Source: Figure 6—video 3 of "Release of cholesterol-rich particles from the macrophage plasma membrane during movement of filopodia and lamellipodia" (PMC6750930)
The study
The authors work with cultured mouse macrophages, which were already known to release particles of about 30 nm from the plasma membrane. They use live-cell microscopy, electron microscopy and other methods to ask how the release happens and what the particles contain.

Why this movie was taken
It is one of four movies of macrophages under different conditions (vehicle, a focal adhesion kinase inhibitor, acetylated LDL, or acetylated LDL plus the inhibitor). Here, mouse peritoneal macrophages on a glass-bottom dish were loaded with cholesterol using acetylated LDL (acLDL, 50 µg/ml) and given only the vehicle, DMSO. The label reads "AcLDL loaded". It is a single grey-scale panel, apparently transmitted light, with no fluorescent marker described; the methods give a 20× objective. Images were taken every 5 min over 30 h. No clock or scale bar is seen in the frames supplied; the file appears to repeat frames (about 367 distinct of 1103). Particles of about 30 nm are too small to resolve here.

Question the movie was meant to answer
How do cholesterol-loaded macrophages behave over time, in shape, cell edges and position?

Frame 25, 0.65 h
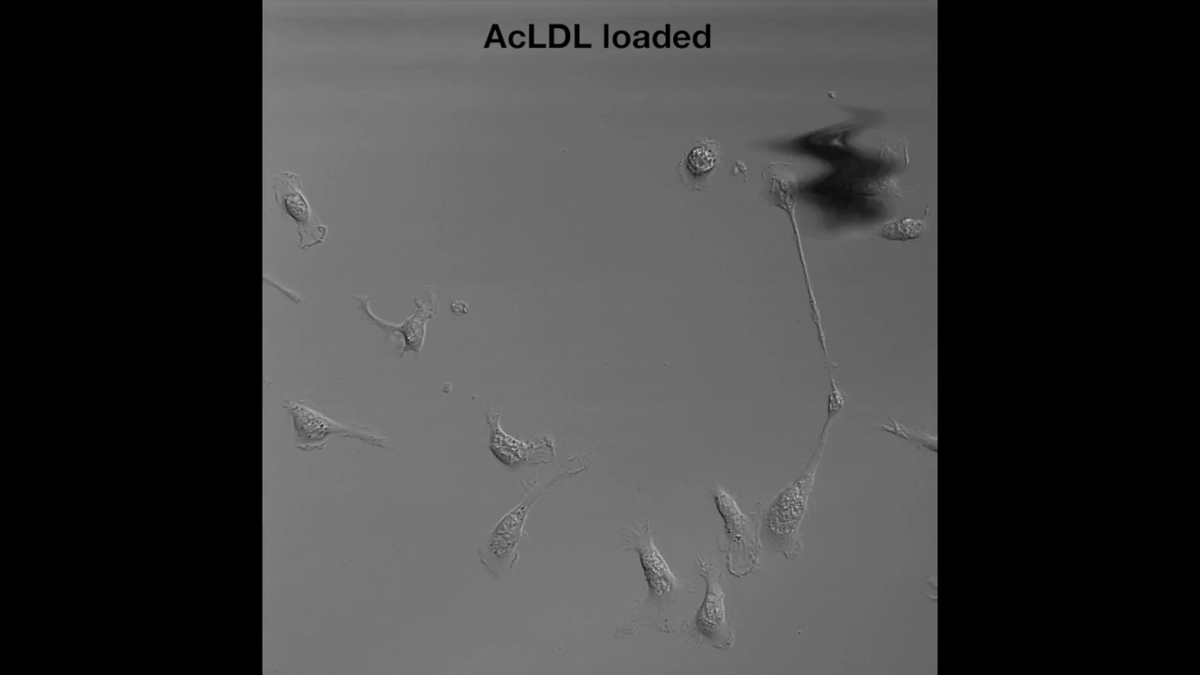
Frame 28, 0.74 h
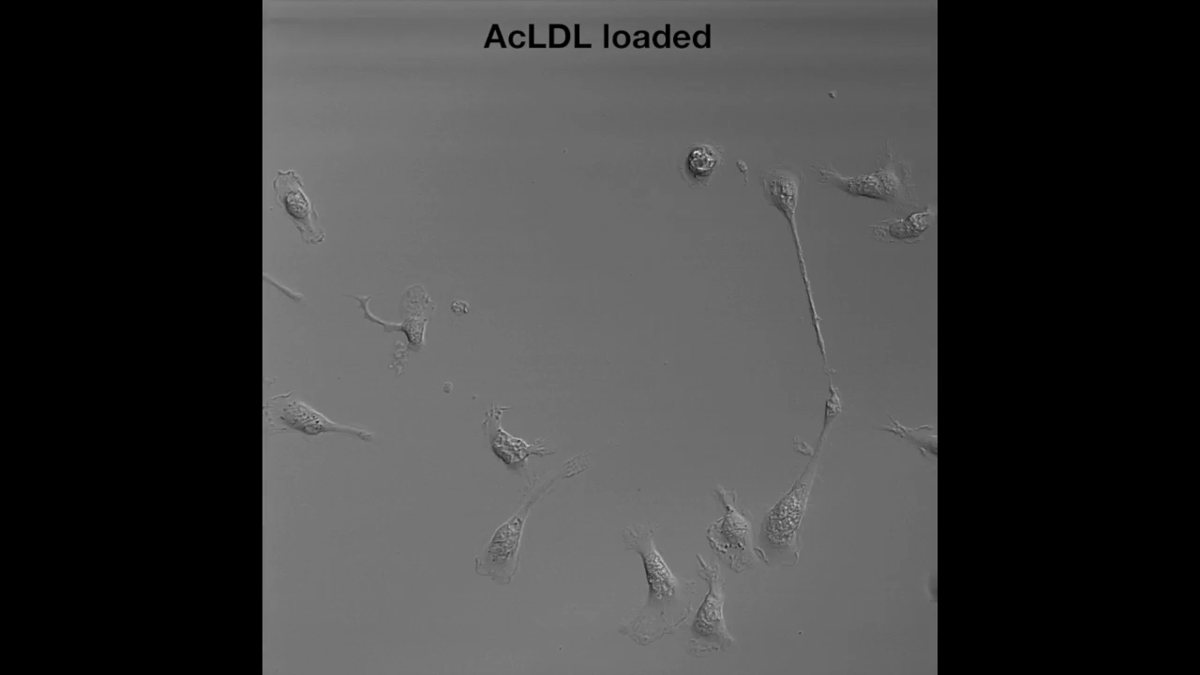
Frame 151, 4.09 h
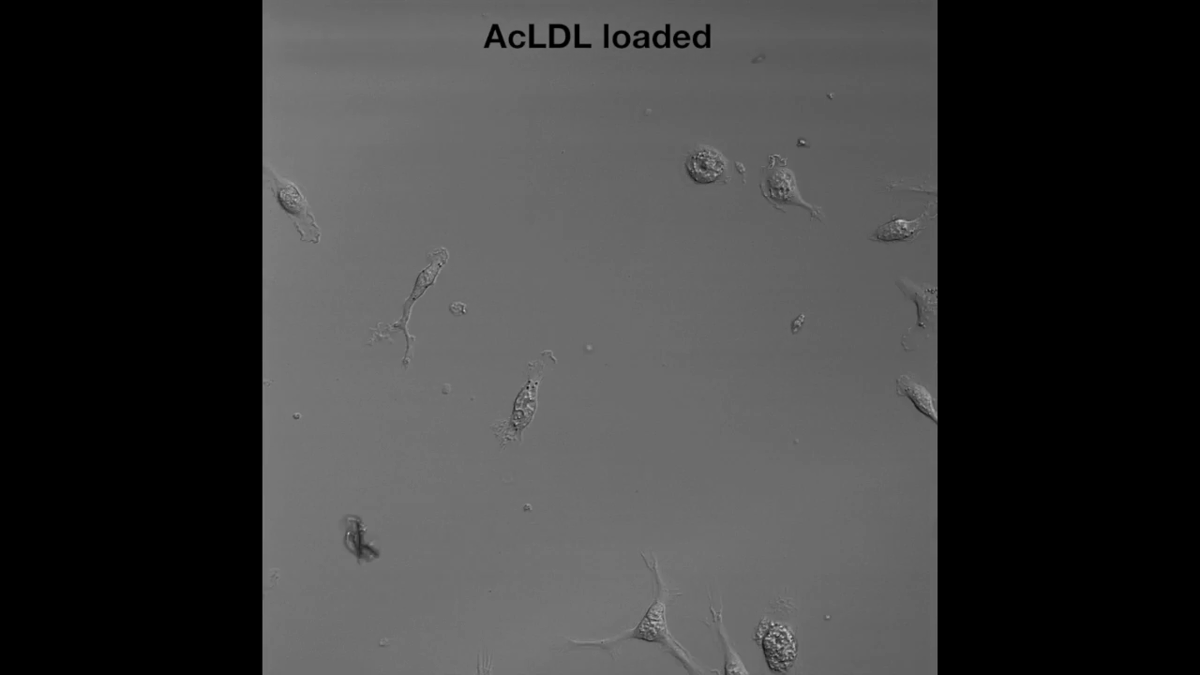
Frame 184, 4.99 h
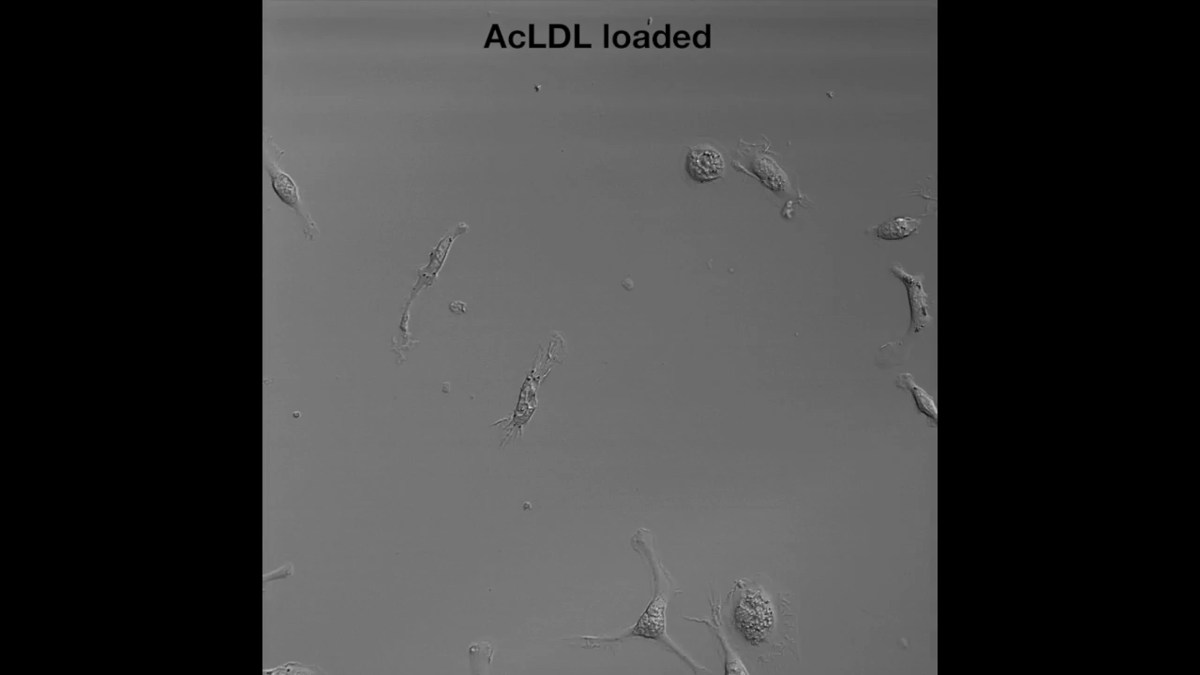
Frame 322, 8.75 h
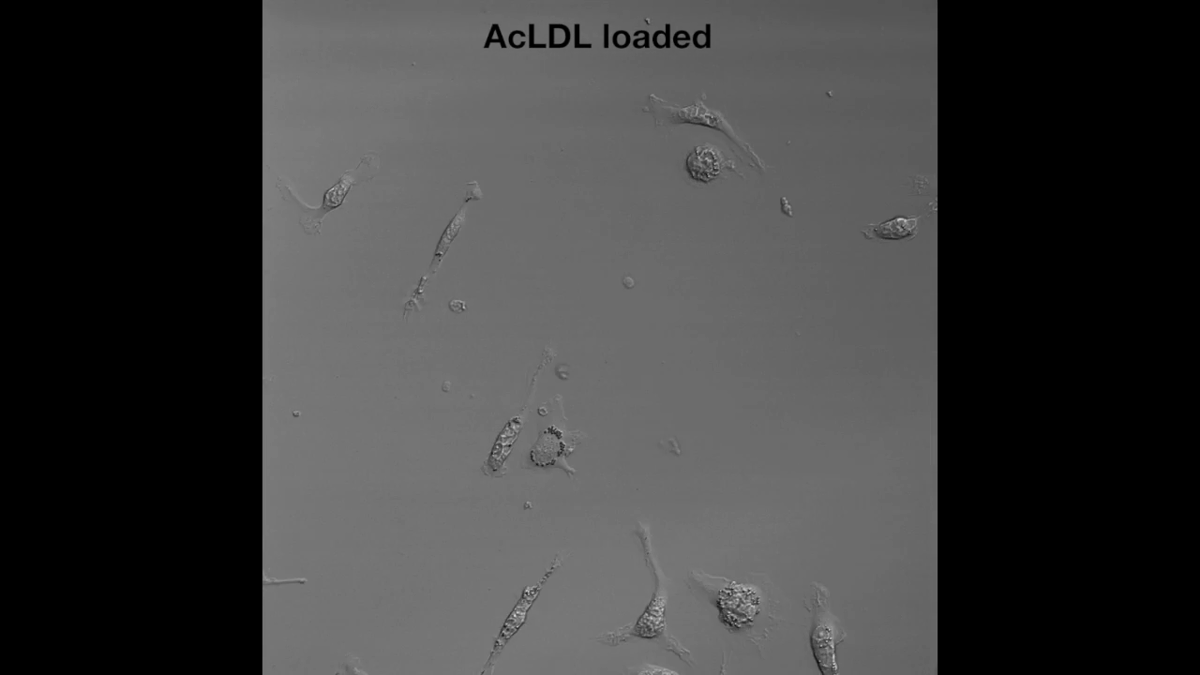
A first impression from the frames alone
A macrophage abruptly reels in a distant granular body on a fine thread. The body lies on the broken strand's line for about three hours, then jumps more than a cell-body length between 4.68 and 4.74 h, with a thread joining it to the cell. This suggests a hair-fine process kept tension or contractility long after the strand parted. It could be a remnant of the strand or a filopodial tether retrieving material (inference). Filopodial retrieval of particles is known in macrophages, but the long delay and single-step pull are unusual. The body's origin is uncertain: a small object already lies beside the strand by 0.84 h, so it may be settled debris and not shed cytoplasm.

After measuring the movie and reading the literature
Loose debris moves to a macrophage and sticks
In one event, a clump that had settled near a macrophage jumped toward it within five minutes, was then seen beside a short thin thread from the cell, and was left on the glass uneaten for 25 hours; it was not a remnant of the earlier strand between cells.

The first reader saw a granular body, lying for hours where a strand between two macrophages had broken, suddenly reeled in on a fine thread, and suggested that a strand remnant kept tension. This is one event in one movie. The jump is real; the story around it is not. What drove the jump cannot be tested here: there is no label and one picture per 5 minutes.

Between frames 172 and 175 the body moved 80 px toward the cell, about the cell's own length with its processes. The image drifted under 0.5 px and 4 of 4 other settled specks stayed still. A short filament, about 20 px, then lies between cell edge and body in two frames, 175 and 178.

Followed backward, the body is not seen as part of the strand. The strand was gone by frame 49; the site was empty at frames 49 and 52; the body appeared at frame 55 among other loose specks. It tumbled, moved 20 px away from the cell at 2.1 h, then settled until 4.5 h. A line test that finds the real strand in 5 of 5 frames finds no thread across the lower gap before the jump; only a weak stub below the cell's process shows at frames 166-169.

Followed forward, the body reached the cell's edge, then lay at one point for 25 hours while the cell moved off and returned past it. It was not visibly engulfed.

Two ordinary readings remain. In the first (about 52%), loose debris came free, moved close, and was held and drawn in over the last part by a short process. In the second (about 42%), a new filopodium pulled it the whole way. For the first: loose objects are common (80% of frames), the body slipped sideways just before the jump, and no long thread was seen. Against it: the other specks did not move, the jump pointed at the cell, and a search that finds this event finds no other such jump at 18 parked sites here or 37 in three sister movies. That rarity moved me toward the second reading. Strand tension is contradicted, about 3%.

The source paper says only that loaded cells kept their mobility; the passages and figures read do not report this event. Filopodia pulling targets to macrophages are described as known in PMC3791455, and fast bead retrieval without engulfment is filmed in PMC6032007 in another cell type. Either way the behaviour is known and interest is low.

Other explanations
1. Active pull over the whole 80 px by a new filopodium that reached loose debris and retracted within 5 min: about 42%. For: direction, stub before, thread after, further approach at frames 181-184, rarity of passive relocation. Against: no line in the lower gap before the jump; reach of about 100 px, over one cell length, whereas 95% of macrophage filopodia were under 8 um in PMC3791455 (no scale bar, so a rough comparison). Also a known behaviour.
2. First reader's: residual strand thread keeping tension for three hours: about 3%. Against: strand gone before the body came; body then moved away and sat still; no thread detected.
3. Stage shift, splice or a different object: about 3%. Against: drift below 0.5 px, specks fixed, size and lobed form kept. Identity across the 5-min gap is inferred from form.

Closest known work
Nearest: PMC6032007 (opened). RBL-2H3 cells with IpLITR 1.1b extend a thin protrusion to a bead and retract it within tens of seconds; beads are often held at the surface, not engulfed. It also cites cord-like tethers on mouse peritoneal macrophages. Same: fast retrieval without engulfment. Differs: mast-cell line, beads, F-actin label.
PMC3791455 (opened): states that filopodia 'have been reported to act as tentacles to pull potential targets towards the cell body' (citing Kress 2007, PMC1913848, not readable), but firmly stuck bacteria are not moved by filopodia alone. Same: thin macrophage process holding a surface object. Differs: bacteria, short distances.
PMC6750930 (opened): live macrophage carrying a dead one.
Left as new: nothing beyond a possibly long reach in one unlabelled event.

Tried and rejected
Strand remnant: body absent at frames 49 and 52, arrives at 55. Drift or splice. Thread across the gap before the jump: none found, positive control works 5 of 5. General surge of medium: rejected, 4 of 4 specks still. Special to acLDL: not shown; loose objects in 80% of frames here, 89%, 47% and 55% in the sisters. First jump search missed the known event; replaced by one that finds it, whose picture step failed, so its hits were viewed in a check.

